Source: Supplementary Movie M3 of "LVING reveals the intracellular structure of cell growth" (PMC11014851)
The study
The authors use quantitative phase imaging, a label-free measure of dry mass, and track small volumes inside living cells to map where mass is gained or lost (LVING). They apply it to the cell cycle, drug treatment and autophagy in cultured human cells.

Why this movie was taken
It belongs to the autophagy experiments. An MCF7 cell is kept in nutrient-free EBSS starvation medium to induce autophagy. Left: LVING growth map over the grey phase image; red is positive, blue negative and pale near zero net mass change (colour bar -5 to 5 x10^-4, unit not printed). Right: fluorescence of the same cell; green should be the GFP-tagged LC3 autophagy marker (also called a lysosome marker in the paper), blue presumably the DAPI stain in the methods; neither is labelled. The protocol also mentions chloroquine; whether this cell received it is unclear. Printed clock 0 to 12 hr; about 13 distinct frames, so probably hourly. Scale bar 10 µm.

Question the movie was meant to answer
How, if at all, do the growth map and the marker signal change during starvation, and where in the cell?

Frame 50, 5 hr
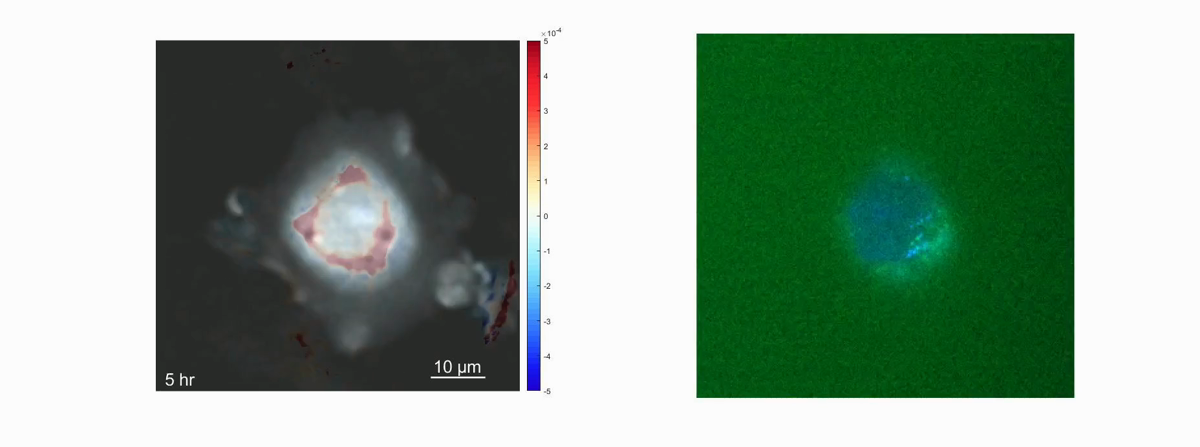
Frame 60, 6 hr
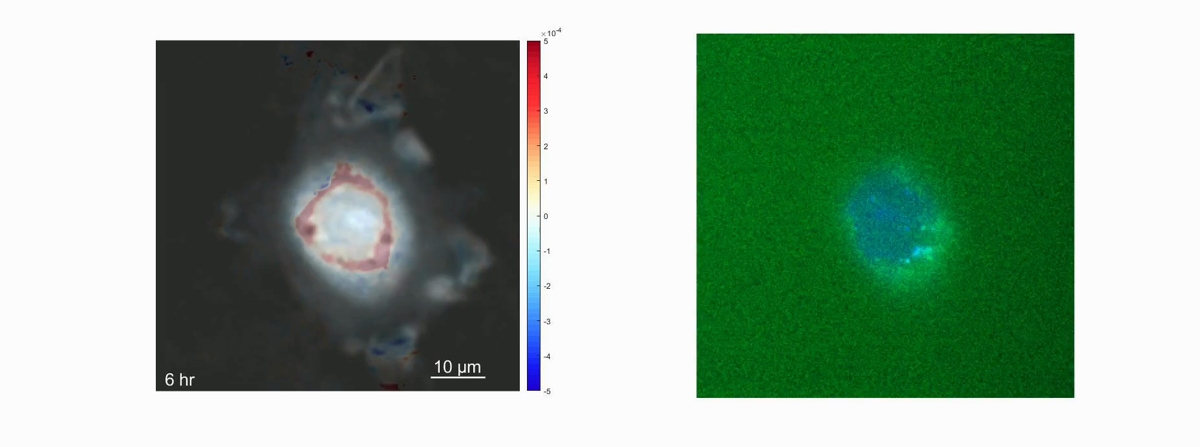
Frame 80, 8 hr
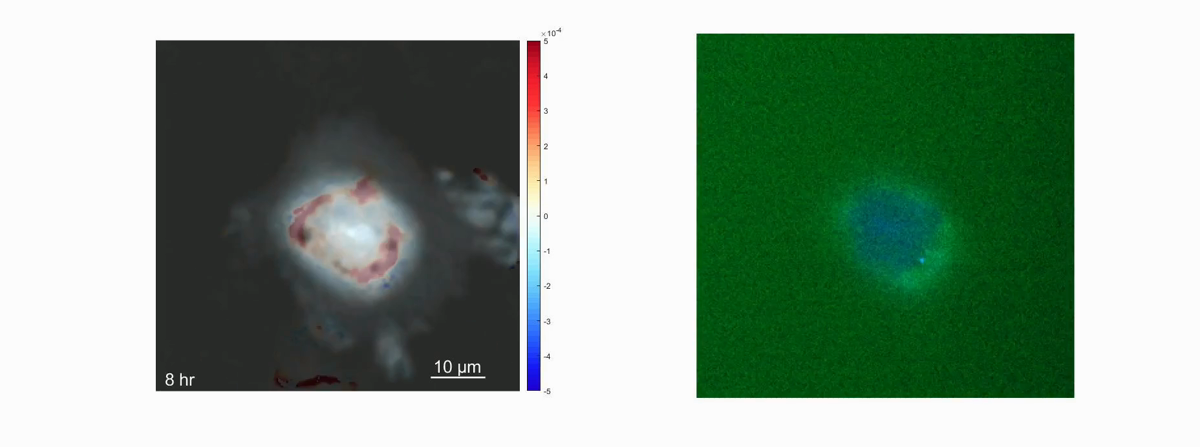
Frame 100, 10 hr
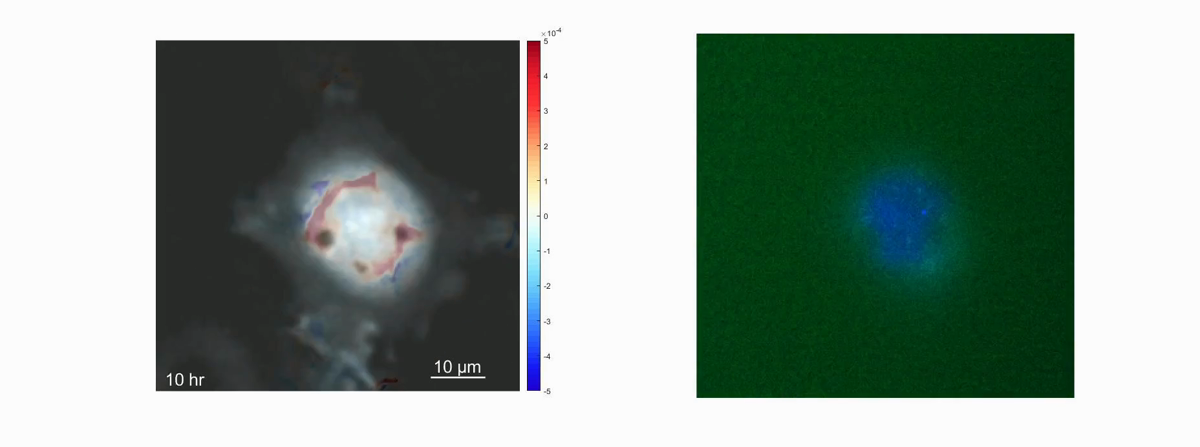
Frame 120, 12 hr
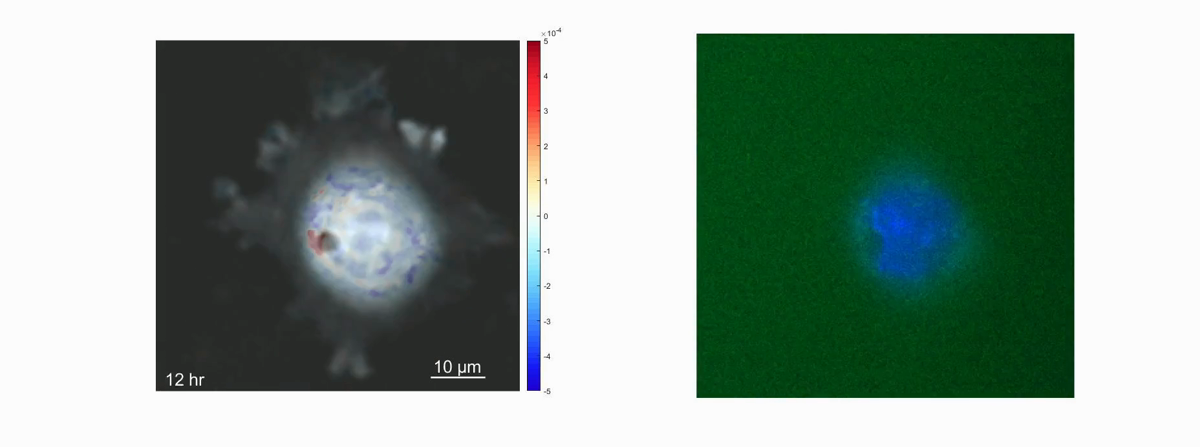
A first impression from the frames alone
The growth map flips abruptly from perinuclear gain to body-wide loss between 10 and 11 hr. Seen: the gain ring or arcs present at every time point from 0 to 10 hr are almost gone at 11 hr. Fine patches of loss cover the body, including the formerly neutral centre, and this holds at 12 hr. The phase signal does not visibly fall and the body spreads slightly. Inference: either a late switch to net breakdown or export after reserves run down, or a shorter tracking window at the end of the recording, which the finer texture favours. A true threshold-like switch many hours after puncta peaked would be biologically notable.

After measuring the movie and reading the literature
Starved cell's gain ring vanishes, loss appears
In one starved breast-cancer cell, the map of local mass change goes within one hourly step from a ring of gain around the nucleus to weak loss over the thick body, but the movie alone cannot tell a real change in the cell from a small step in the measurement.

The decisive tests could not be run: this cell's raw mass by the minute, and recomputing the maps with a fixed window. What follows separates the seen change from its untested cause.

Seen, in one starved MCF7 cell: for eleven hourly maps (0-10 hr) a broken ring of mass gain surrounds the nucleus, covering 24-31% of the thick body, with almost no strong loss (0-3.6%). At 11 hr gain falls to 2.7% and loss rises to 25.1%; at 12 hr they are 2.8% and 21.4%. Neighbouring maps correlate at 0.72-0.89 until 9-10 hr, then 0.42. Background colour does not move, so this is not a display shift. None of the three other movies flips, but none is a starved MCF7 cell.

The centre was already faintly on the loss side before. The 'finer texture' is mainly disappearance of the ring: feature size in the ring-free centre is within the earlier range, although its contrast is the highest of the series. A shortened final window is unlikely: the paper prints what is plainly this cell at 11 hr, beside a trace continuing to 15 hr.

Two causes remain close. A real late loss of perinuclear gain (0.45) fits the text that growth in starved cells shuts down, and the mean mass of 21 MCF7 cells, which falls faster at about 10-14 hr and then levels. The implied loss, roughly 1-2% per hour by my estimate, is too small to show in the grey image.

A small step in the measurement (0.35) fits the suddenness. Much of the change is one offset across the body. The mean curve has a bump and drop at 12.0-12.4 hr, inside the two-hour windows starting at 11 and 12 hr and barely in the one starting at 10, if that is how maps are stamped. A published single-cell mass track shows one-minute spikes. But a step must also erase the ring, and whether this cell shares it is unknown.

Other evidence cuts against a neat story. The authors' 'degradation' trace drops at 11 hr while loss in the movie rises. Their blot shows MCF7 LC3-2 no higher in EBSS than control, so autophagy as the cause is untested. Cell type and colour-bar units disagree between legends and figures.

The paper (PMC11014851) already shows the end state and its timing, calling the decline gradual. What is left as new is only the one-step sign change in a single cell; a true threshold is unlikely (0.1).

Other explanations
1. Step or spike in measured phase or mass inside the 11 and 12 hr windows (refocus, reference, field event, segmentation of the mean curve); about 0.35. For: the Fig. 5d mean has a bump and drop at about 12.0-12.4 hr and a smaller step near 13.6 hr; if maps are stamped at window start, 11-13 and 12-14 hr contain it and 10-12 hr barely does. Fig. S4a shows 1 min mass scatter of order 10-20 pg and single-frame spikes, one to about 380 pg. Against: unknown whether this cell is among the 21 or how windows are stamped; a step near 0.8 hr leaves no flip in the 0 hr map; it must also erase the ring, which falls more than the rest.

2. Shorter tracking window at the end of recording; about 0.07. For: whole-body texture shrinks and centre SD is the highest of the series. Against: S9h, apparently the same cell, runs to 15 hr; imaging was 24 h; ring-free feature size is not finer; M2 and M4 end without a flip.

3. Spreading or flattening missed by 2D tracking; about 0.08. For: the paper admits error with large height changes; area rises 7% from 11 to 12 hr. Against: area rose 0% from 10 to 11 hr, while rises of about 19% (4-5 hr) and 24% (8-9 hr) brought no loss.

4. Display, colour-scale or background shift; below 0.03: background colour unchanged.

5. Onset of cell death; about 0.02-0.05: blebs still change and the body is bright at 12 hr, but there is no viability marker.

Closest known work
Nearest, opened: PMC11014851 (source). Same: growth shutdown and degradation in starved cells, with this cell's 11 hr map printed and a trace that steps at 11 hr. Left as new: only that the map changes sign within one hourly step in this one cell.
PMC9005622 (opened, passages): the velocimetry used; errors rise in feature-poor regions and out-of-focus features blur. No starvation case in the passages read.
PMC12872001 (opened, passages): single-cell autophagy reporters in U2OS; further rise several hours into amino-acid starvation. 6 h only, no mass measurement in the passages read.
PMC5569045 (opened, passages): glutamine and autophagy restore mTORC1 in prolonged amino-acid starvation; could explain continued synthesis for hours, but no mass map.
PMC8303735 (search result only, not opened): long-term single-cell dry-mass monitoring.
No paper with a mapped within-cell sign flip under starvation appeared in seven searches.

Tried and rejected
First segmentation caught the white page margin and was discarded; panel bounds were remeasured. Truncated window: tested by ring-free texture, ends of other movies and S9h; not supported, though centre SD rises. Global colour shift: rejected on background. Spreading: not supported from 10 to 11 hr. Total mass from displayed grey: too noisy for a few per cent. Matching S9h to blue area: failed. Fluorescence background varied too much (green 51-103) to date a marker change against the flip. Could not be run: raw mass, fixed-window recomputation, truncation.

